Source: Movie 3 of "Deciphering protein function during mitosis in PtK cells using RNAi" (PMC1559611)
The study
The authors test ways of removing or blocking mitotic proteins in PtK cells, a flat marsupial (Potorous tridactylus) kidney line with few, large chromosomes. One target is MCAK, a kinesin that depolymerizes microtubules. They compare siRNA knockdown with microinjection of anti-MCAK antibody, each with its own control.

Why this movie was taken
It is the control for antibody injection. A cell in prophase was microinjected with control IgG and then followed by time-lapse phase contrast microscopy. The line is probably PtK2, though the injection methods do not say so explicitly. Single panel, greyscale, with no fluorescent marker; contrast comes from phase differences within the cells. Images were collected with a 40x/0.60 objective at 30-s intervals (100-ms exposures) at 36-37.5°C. The file has 119 frames. No clock or scale bar is visible in the frames supplied, and the time between injection and the first frame is not given for this cell.

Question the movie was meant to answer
How do the chromosomes of a control-injected cell move and become distributed over time, and with what timing?

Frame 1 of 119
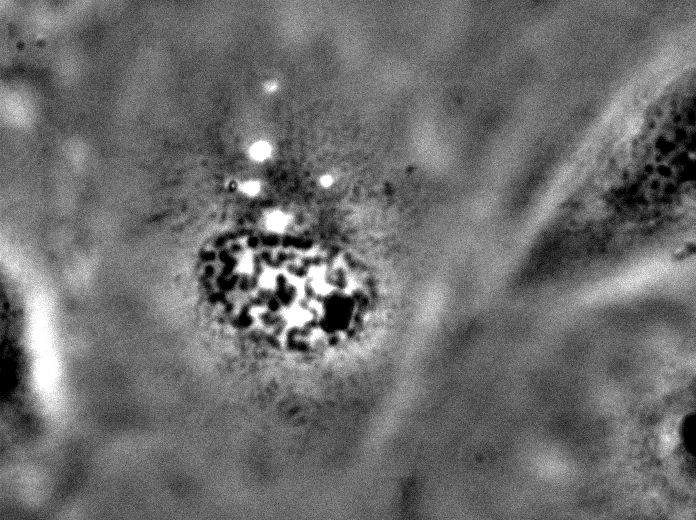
This PtK cell is in late prophase: its chromosomes have condensed but still seem confined within the nucleus. Dense chromatin is dark in phase contrast, and it forms short, thick threads and dots separated by clear nucleoplasm, many of them along a smooth oval rim, as expected while chromosomes are still attached to an intact envelope. The large, compact dark body among them is probably a nucleolus that has not yet dispersed, which also argues that the envelope has not broken down.

Normally, cyclin B-Cdk1 activity drives envelope breakdown. Microtubules from the two centrosomes then capture kinetochores, and motors together with microtubule growth and shrinkage bring the chromosomes to the spindle equator. Anaphase follows once the spindle checkpoint is satisfied. MCAK, which depolymerizes microtubule ends, is known to help correct faulty kinetochore attachments. Control IgG should leave it active, so this cell tests whether injection itself disturbs chromosome movement or timing.

Spindle microtubules and centrosomes cannot be resolved here. The cell stays flat and spread among its neighbours, typical of PtK cells entering mitosis. The bright, round bodies beside the nucleus are probably vacuoles or droplets; whether injection produced them cannot be told from this frame.

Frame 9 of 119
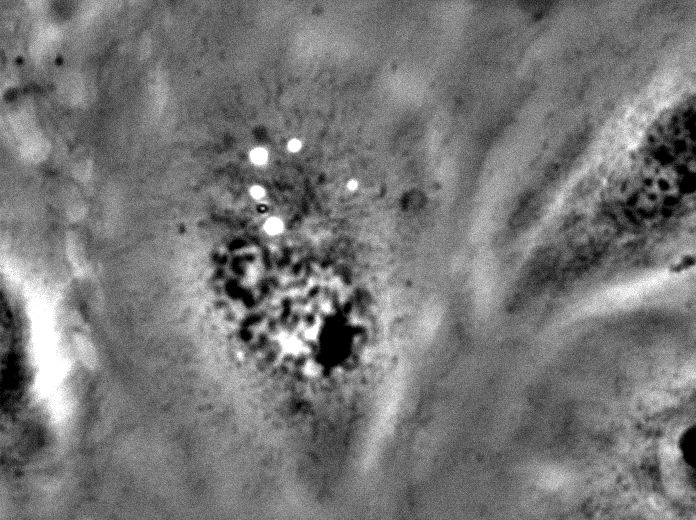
This cell stays in late prophase over these 4 minutes, and its nuclear envelope has probably not yet opened. Condensed threads still fill a compact region with bright nucleoplasm between them. The dark body, probably the nucleolus, stays intact and becomes larger and knobbly, perhaps because chromosomes clump against it. The smooth chromatin rim facing the droplets indents from about frame 4, and the bright spaces shrink by about a third. A focus change after frame 3 sharpens the cytoplasmic granules and probably contributes, so this greying is weak evidence that cytoplasm is mixing in.

A centrosome is probably sitting at that indentation. A small pale zone with a faint central dot appears just outside the rim by frame 4 and stays beside it, as expected if dense microtubules exclude organelles around a centrosome and press on or pull at the envelope. The chromosomes are also spread less evenly, with one group at the end away from the dark body, but there is no sign of a metaphase plate.

The outermost droplet moves inward toward the nucleus, while a small dark particle first drifts away and then returns to lie between the droplets. Faint radial streaks cross the cytoplasm there. This fits dynein-driven transport toward the suspected centrosome, though neither microtubules nor motors are visible.

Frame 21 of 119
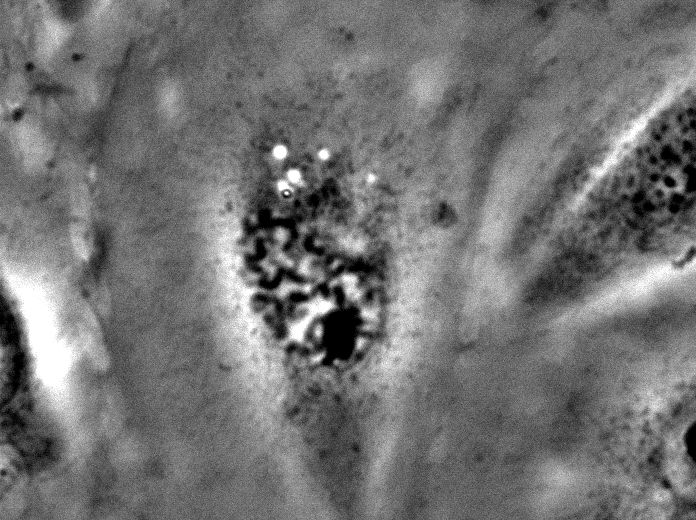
The chromosomes continue to condense and separate into individual bodies over these 6 minutes, while the cell remains in late prophase. Fine dots and threads become thicker, curved rods, probably through condensin-driven compaction. The cluster noted at frame 9 loosens, so it was not the start of lasting congression.

Bright, granule-free spaces remain between the chromosomes, and the large dark body persists at nearly constant size. Both fit a nucleus that still excludes cytoplasmic organelles and has kept its nucleolus.

The pale zone in the indented rim keeps its place, and its central dot becomes clearest at frames 12-13 before fading. The dot comes and goes as focus changes while the zone itself lasts, which suits a centrosome whose dense microtubules exclude organelles. Two droplets and the dark particle gather near this side, consistent with inward transport. Brighter flanks and a slightly narrower chromosome region suggest the cell is mildly contracting and thickening.

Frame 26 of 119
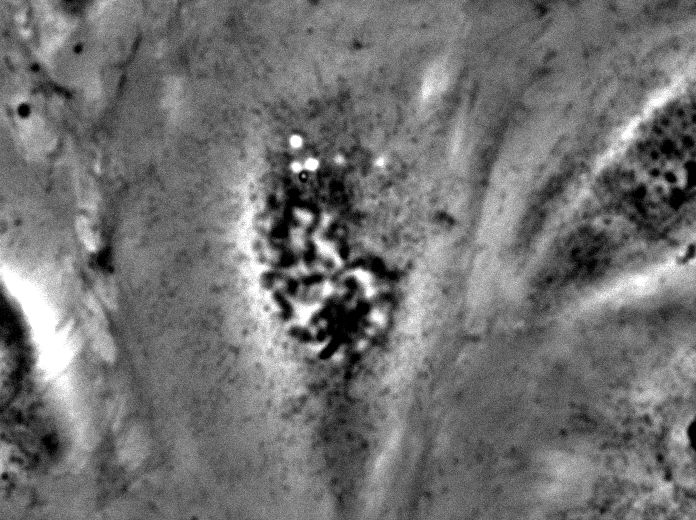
The nucleolus is probably now disassembling, which places the cell near the end of prophase. The large dark body is still solid at frames 21-22, then loosens over about 2 minutes into darker strands with lighter gaps, and a thick chromosome rod stands out at its lower end. This supports the idea of a nucleolus with chromosomes clumped against it. Mitotic kinases are known to shut down rRNA transcription and release nucleolar proteins, typically shortly before the envelope opens.

The chromosomes also become thicker and more distinct, but they stay scattered, with no congression toward a plate. On the side with the suspected centrosome, the clear zone fills with fine granules and the chromosome boundary stays deeply indented. Microtubules pressing on or pulling at the envelope could do this, although sharper focus on the granules from frame 24 contributes. Bright spaces persist between the chromosomes, so full mixing with cytoplasm is not yet evident.

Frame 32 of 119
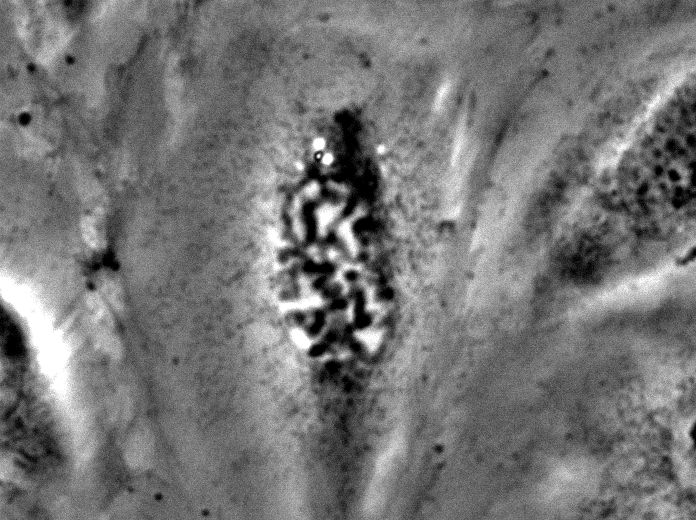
The nucleolus finishes disassembling while the chromosomes appear still confined, so this cell is probably at the brink of envelope breakdown. The dark body breaks up by about frames 28-29, leaving separate thick rods with lighter gaps where it sat. This confirms the loosening seen at frame 26 and suggests that the remaining nucleolar material is dispersing into the nucleoplasm.

The chromosomes remain scattered through an oval region with clear spaces between them, and no plate is forming. That region becomes narrower and slightly longer, and its indentation largely smooths out. Sideways squeezing by cortical contraction, or forces from microtubules around the nucleus, could do this. The vanishing indentation weakens my idea of a centrosome pressing steadily there.

Granular cytoplasm condenses into a dark cap beside the droplets, extending along one flank, and the outlying droplets draw closer. Dynein-driven organelle gathering near a centrosome would fit, but local thickening of the contracting cell would also darken it.

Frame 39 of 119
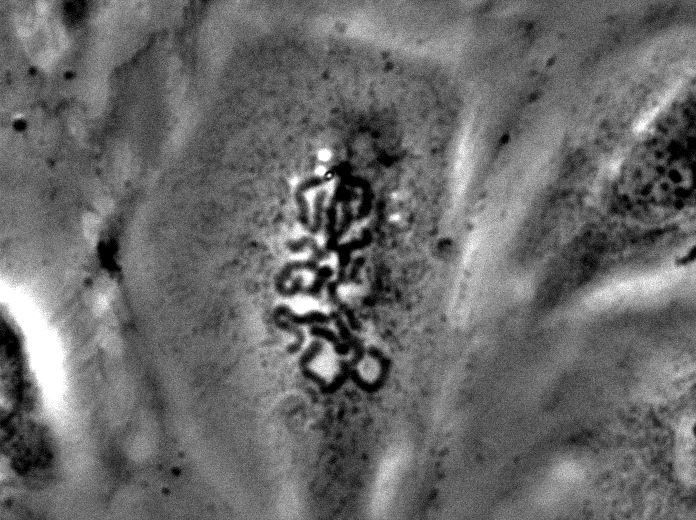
The nuclear envelope has probably now broken down, putting the cell in early prometaphase about 3.5 minutes after the last note. The oval boundary holds through about frames 34-35, then gives way to a ragged outline. Granular cytoplasm occupies the flank where chromosomes had lined the rim, and the space within some chromosome loops greys toward cytoplasmic tone, although focus may contribute.

The chromosomes can now be followed as long, looping bodies. They draw into a narrower, elongated array, with several arms splaying sideways from a darker central line. This could be early congression, but no compact plate exists. At the droplet end, bends face outward and arms trail inward, as expected if kinetochores are being pulled toward a nearby pole. Spindle orientation is still a guess.

The dark granular cap loosens from about frame 35, and one droplet group moves away along the flank, so the organelle gathering I linked to dynein was transient. Microtubule reorganization or a change in cell shape could explain its dispersal.

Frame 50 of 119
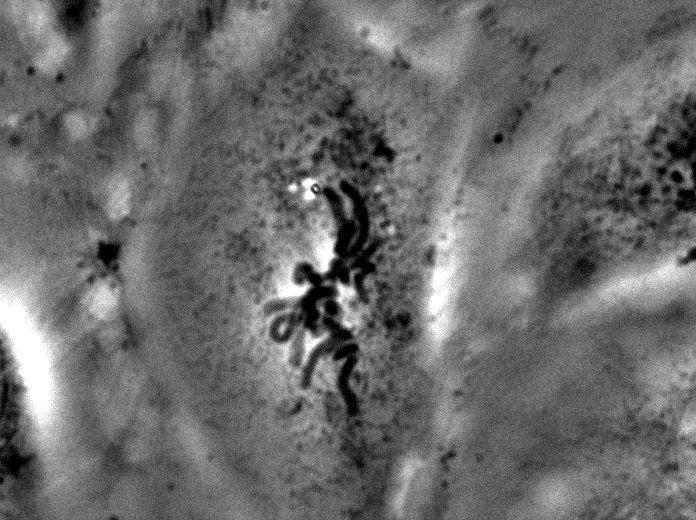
The spindle is probably drawing centromeres inward, so the cell is now clearly in prometaphase, 5.5 minutes on. The closed chromosome loops at the end away from the droplets open by frame 41. By about frames 43-46 arms fan outward from a crowded central region, as expected if microtubules hold the kinetochores there while chromokinesins and growing microtubules push the arms away. The spindle itself remains unresolved, apart from possible faint streaks beside the lower chromosomes at frame 43.

At the droplet end, the outward-facing bend opens from about frame 45, and by frame 50 two thick arms trail outward from the centre. That reversal weakens my frame 39 reading of a sustained pull toward a pole there; those chromosomes may have reoriented, or the bend may have been left from nuclear packing.

The chromosomes also look shorter and thicker, consistent with further condensation, though overlap contributes. The uneven, elongated array is not yet a metaphase plate, but control IgG has not blocked this large-scale chromosome movement.

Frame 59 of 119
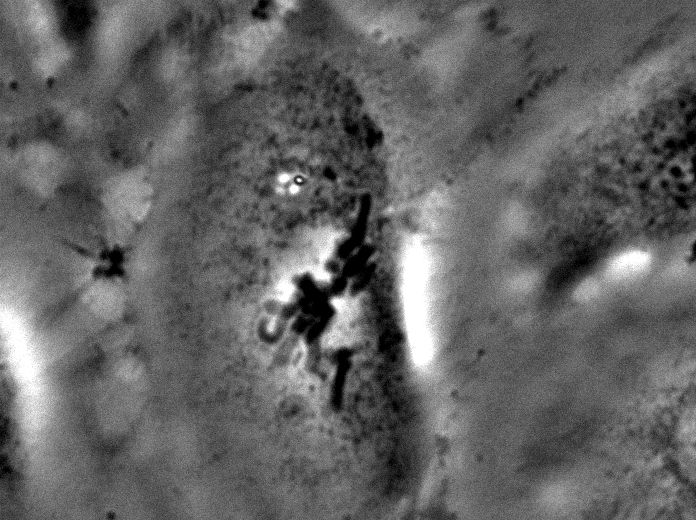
The spindle is probably now bipolar and drawing most chromosomes toward its equator, putting the cell in mid-to-late prometaphase. The scattered array consolidates into a dense oblique bar by frames 55-57, as the two long arms at the droplet end swing, straighten and merge into its upper part. Granule-free zones flank the bar, one toward the droplets and one toward the bright cell margin. Spindle microtubules commonly exclude organelles, so the spindle axis probably runs between these zones, across the bar, rather than along the elongated array.

Congression is incomplete. One chromosome separates from the lower group by frame 55 and stays apart, its thick end facing the clear zone and its arm trailing away, as expected if it is attached to only one pole. Here active MCAK could help correct attachments, though its action is not visible.

The cell also rounds moderately: its near flank draws inward from about frame 53, its halo brightens, and a thin strand, probably a retraction fibre, remains by frame 59.

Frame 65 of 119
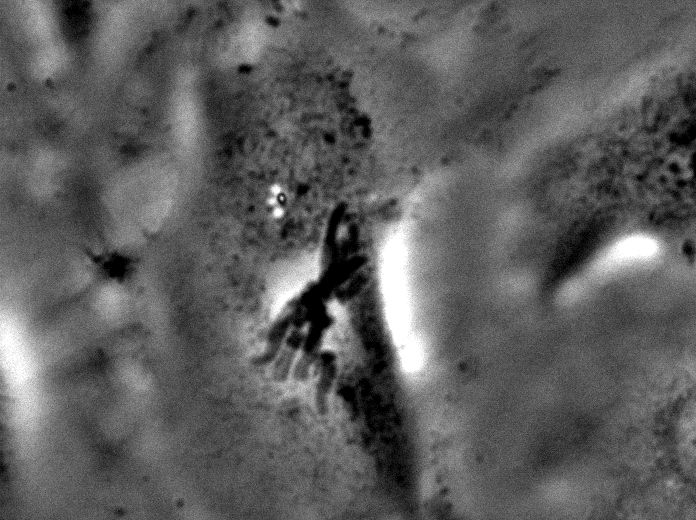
The spindle is aligning most centromeres into a narrower line, so this cell is in late prometaphase and close to a metaphase plate. Chromosome knobs that jut into the clear zone on the droplet side through about frame 63 draw into the bar by frames 64-65, leaving its edge straighter. Arms still splay from both ends; the curled lower arm opens into a trailing one. Kinetochores are probably balancing pulls from both poles while the flexible arms lag or are pushed outward.

The outlying chromosome closes part of its gap with the lower group but has not joined the line. Its thick end stays near the clear zone while its arm repeatedly bends and straightens, consistent with kinetochore attachment and a passive arm. Whether it is now bi-oriented cannot be told.

Faint streaks cross the clear zone beside the bright margin around frame 61, possibly spindle fibres, supporting an axis across the bar. That zone then narrows as the near flank keeps moving inward, probably through cortical contraction. No sister separation is visible.

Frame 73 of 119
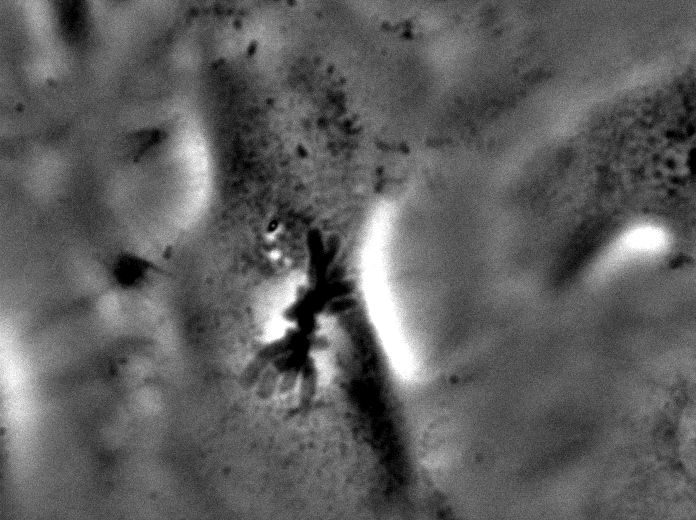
The last unaligned chromosome joins the others during this interval, so the cell is in very late prometaphase or early metaphase. The outlier noted at frame 59 meets the lower group by about frames 66-67, with its arm trailing beside those of its neighbours. Its thick end stands off again toward the bright margin at frames 70-71 and is back in line by 72-73. It has probably become bi-oriented, with kinetochores bound to both poles. Correction of a one-pole attachment, or sideways transport along other chromosomes' fibres, could explain this, and neither is visible here.

The aligned chromosomes keep moving. Knobs bulge from the bar toward the bright margin around frames 68-71, then toward the droplets by frames 72-73, leaving a zigzag core. In other PtK cells, bi-oriented kinetochores oscillate as their microtubules alternately grow and shrink. These shifts fit that, and the outlier's brief excursion may be the same behaviour.

Both flanks continue drawing inward, so rounding proceeds. Sister chromatids remain together, as expected while the spindle checkpoint is unsatisfied or only just being satisfied.

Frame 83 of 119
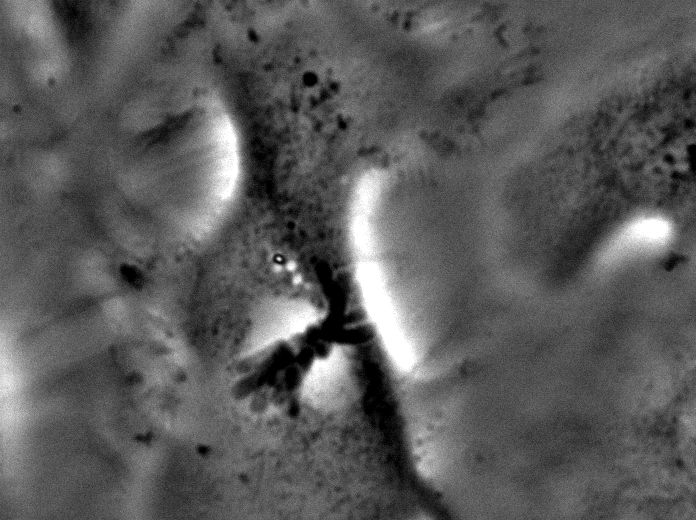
The spindle is probably bi-oriented and holding all the chromosomes in metaphase while it turns and shifts inside the narrowing cell. Over 5 minutes the plate tilts by roughly 15 degrees, its lower part swinging away from the bright margin's long axis. The flanking clear zones move with it and now lie as broad wedges on opposite faces, so the spindle as a whole is probably turning. The droplets move the same way as the bar, so the surrounding cytoplasm is probably being carried along.

Chromosome knobs bulge toward the droplets around frames 75-76, then draw back, leaving a straighter edge on that face by frame 83, in line with kinetochore oscillation. The upper arms stay upright and others reach toward the bright margin, so the plate is bent, perhaps because the nearby cortex crowds it.

Small light gaps open within the bar around frames 80-81, but no two chromosome sets move apart. They are more likely spaces between chromosomes than anaphase onset. Both flanks continue to draw in, and fine streaks at their bright edges are probably retraction fibres.

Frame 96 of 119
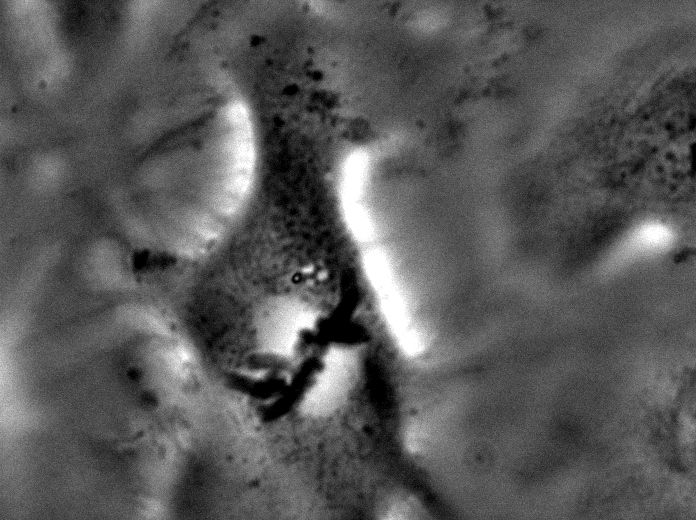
The spindle is still holding sister chromatids together in metaphase, with anaphase not yet visible about 12 minutes after the last chromosome settled into the plate. In other PtK cells, anaphase usually starts roughly 20 minutes or more after the last kinetochore attaches, so this wait alone does not suggest that IgG has delayed the cell.

The plate remains dynamic. A knob pushes into the droplet-side clear zone around frames 85-87, and a gap nearly splits the plate by frames 88-89. The gap closes by frame 92, so it was chromosome shuffling rather than sister separation, probably from kinetochore oscillations. By frame 96 the core is a thinner zigzag, with the lowest arms curled and splayed apart, as expected if centromeres are held while arms swing freely.

Both clear zones stay on opposite faces of the plate, supporting a stable bipolar spindle. The cell narrows further, its granular cytoplasm darkens as it probably thickens, and striations sharpen along the far flank, probably retraction fibres. The droplets regroup closer to the plate's upper end, perhaps carried by this contraction.

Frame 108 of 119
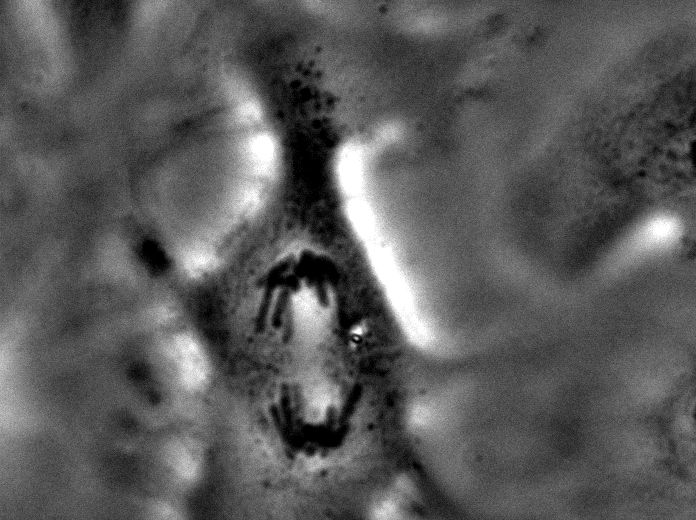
The cell has entered anaphase, and its spindle pulls the sister chromatids apart. The plate loosens around frame 98 and by frame 100 has split into many near-parallel rods, so cohesion is probably lost at about frames 98-100. The known trigger is APC/C-driven securin loss, which frees separase to cut cohesin. Anaphase starts about 16 minutes after the last chromosome first met the plate and 13-14 minutes after it settled there, so control IgG did not block checkpoint release.

The sets spread most rapidly through about frames 103-104, then more slowly on average. Each forms a cap with arms trailing toward the equator, as expected if shortening kinetochore fibres lead and spindle elongation contributes. No obvious laggard remains between them, where an organelle-poor midzone, probably containing central-spindle microtubules, replaces the polar clear zones.

The separation axis also swings by roughly 35-40 degrees in about 3 minutes, bringing it in line with the cell's long axis by frame 106. The droplets shift from poleward to beside the equator, probably displaced by the turning spindle. No cleavage furrow is evident yet.

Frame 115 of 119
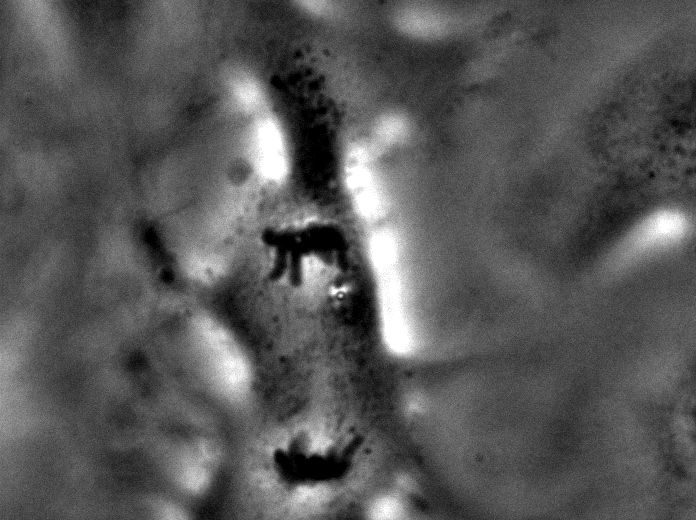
The spindle keeps driving the sister chromatid sets apart while the cell begins to constrict between them, so it is in late anaphase with furrowing under way. The distance between the leading edges of the two sets grows by about a third in 3.5 minutes, most quickly through about frames 111-112 and then more slowly. Spindle elongation (anaphase B) probably accounts for much of this, with motors sliding midzone microtubules or pulling on the poles, but the poles are not resolved. The caps flatten into compact bars and their trailing arms shorten as both sets gather in, with no laggard or bridge between them.

Both flanks move inward at the equator from about frames 111-112, by similar amounts, and the width there falls by about 30% by frame 115. The flanks near the upper end of the cell hardly move, so this is local ingression rather than general narrowing. A RhoA-driven actomyosin ring, known from other animal cells, would explain it. One flank bows in visibly; the other swings in only at its equatorial end, so its notch is less obvious.

Granules enter the clear midzone, leaving only a faint central track, perhaps because its microtubules are bundling. The droplets hold near the equator until frame 111, then move quickly toward the upper set by frame 113, through motor transport or cytoplasmic flow.

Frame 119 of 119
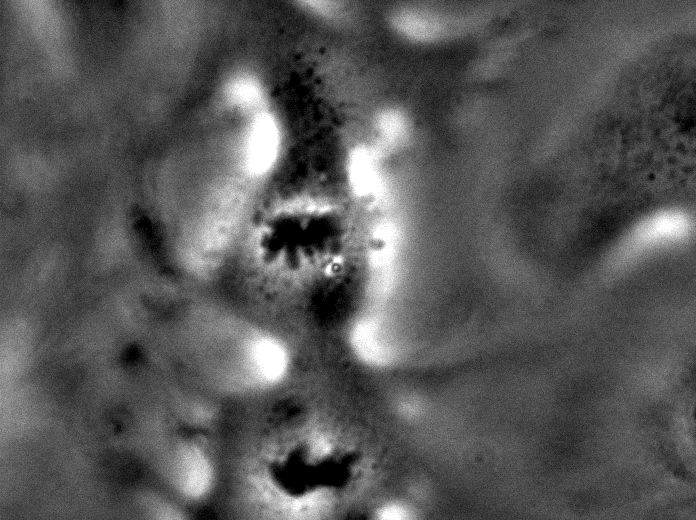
The cell is now in cytokinesis: the cleavage furrow that began by frame 115 cuts deeply in between the separated sister sets. Both flanks keep moving inward at similar rates, and the neck shrinks steadily to about 40% of its width in 2 minutes, midway between the chromatid sets. In other animal cells, midzone and astral microtubules position RhoA activation there, and an actomyosin ring then constricts, compressing the midzone microtubules.

The sets gain little further distance, under 10%, so anaphase B is nearly finished. The remaining arms of the upper set shorten by frame 119, leaving two compact masses, probably through further chromatin compaction; no re-forming envelope can be seen. Dark granular cytoplasm gathers beside the furrow, probably pushed by constriction, and small bodies at the flanks near the upper set from about frame 116 may be cortical blebs.

The movie ends before abscission, but the IgG-injected cell has aligned and separated its chromosomes and begun dividing, with anaphase starting about 30 minutes after probable envelope breakdown.

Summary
A dividing cell condenses its chromosomes, captures kinetochores on spindle microtubules and separates sister chromatids once checkpoint inhibition ends. With frame 1 as time zero, this PtK cell spent about 17 minutes in late prophase. A probable centrosome, a pale zone with a central dot, lay against the indented nucleus from about 1.5 minutes, and the nucleolus disassembled at about 10-14 minutes. The nuclear envelope probably broke down at about 17-19 minutes, when the smooth chromosome boundary was lost. Chromosomes then gathered into an uneven bar across a probably bipolar spindle by about 27-29 minutes. One chromosome stayed outside until about 33 minutes, stood off again briefly and settled by about 36 minutes. The plate kept shifting and tilting through metaphase, as expected if kinetochore microtubules were growing and shrinking. Sister chromatids separated at about 48.5-49.5 minutes and moved apart without an obvious laggard, fastest in the first few minutes. Both flanks moved inward at the equator from about 55.5 minutes, and the cell's width there had fallen by roughly 70% at 59 minutes, when the movie ended before abscission. Microtubules, motors, MCAK and checkpoint proteins were never visible; their roles come from other work.

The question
The movie answers this clearly for the order and distribution of chromosome movements, and partly for timing. Chromosomes were scattered within the nucleus (frames 1-34), gathered into a bar with one outlier (frames 55-65), aligned (frames 66-73), held a dynamic plate (to about 97), then split into two sets (98-108) that ended on either side of a furrow (119). Alignment took roughly 15-18 minutes after probable envelope breakdown, and anaphase began about 13-16 minutes later. Breakdown itself was inferred, with focus changes. IgG injection did not prevent congression, segregation or furrowing. The paper's control-siRNA cell passes the same stages and, if filmed at the same interval, takes about 22-23 minutes from envelope breakdown to anaphase against about 30 here. One cell of each kind cannot separate a modest injection delay from normal variation.

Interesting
1. The spindle turned late. The plate lay oblique to the cell through metaphase (frames 59-96), then the separation axis swung by roughly 35-40 degrees to the cell's long axis within about 3 minutes of anaphase onset. In the control-siRNA cell the plate was already square to the long axis before anaphase. Shape sensing through astral microtubules and dynein, or pulling by retraction fibres, could do this; both are reviewed for other cells (PMC12193269). The rotation is clear, its cause unknown. Imaging labelled tubulin in cells on shaped micropatterns, with and without dynein inhibition, would test this.

2. One chromosome aligned late, joining about 5 minutes or more after most others and standing off once more before settling. It may have been attached to one pole, then corrected or carried along neighbouring fibres. The delay is clear, the attachment state a guess. Kinetochore, tubulin and Mad2 labels, with CENP-E inhibition or anti-MCAK injection, could separate these routes.

3. The cell narrowed markedly before anaphase: its waist beside the plate shrank by about a third between frames 74 and 94. PtK cells are known for staying rather flat, but the control-siRNA cell also lies between inward-drawn, bright flanks, so injection is not needed to explain this shape. Cortical tension or neighbouring cells could contribute. I am confident of the narrowing but not its cause. Comparing uninjected, buffer-injected and IgG-injected cells, with ROCK inhibition, would help.

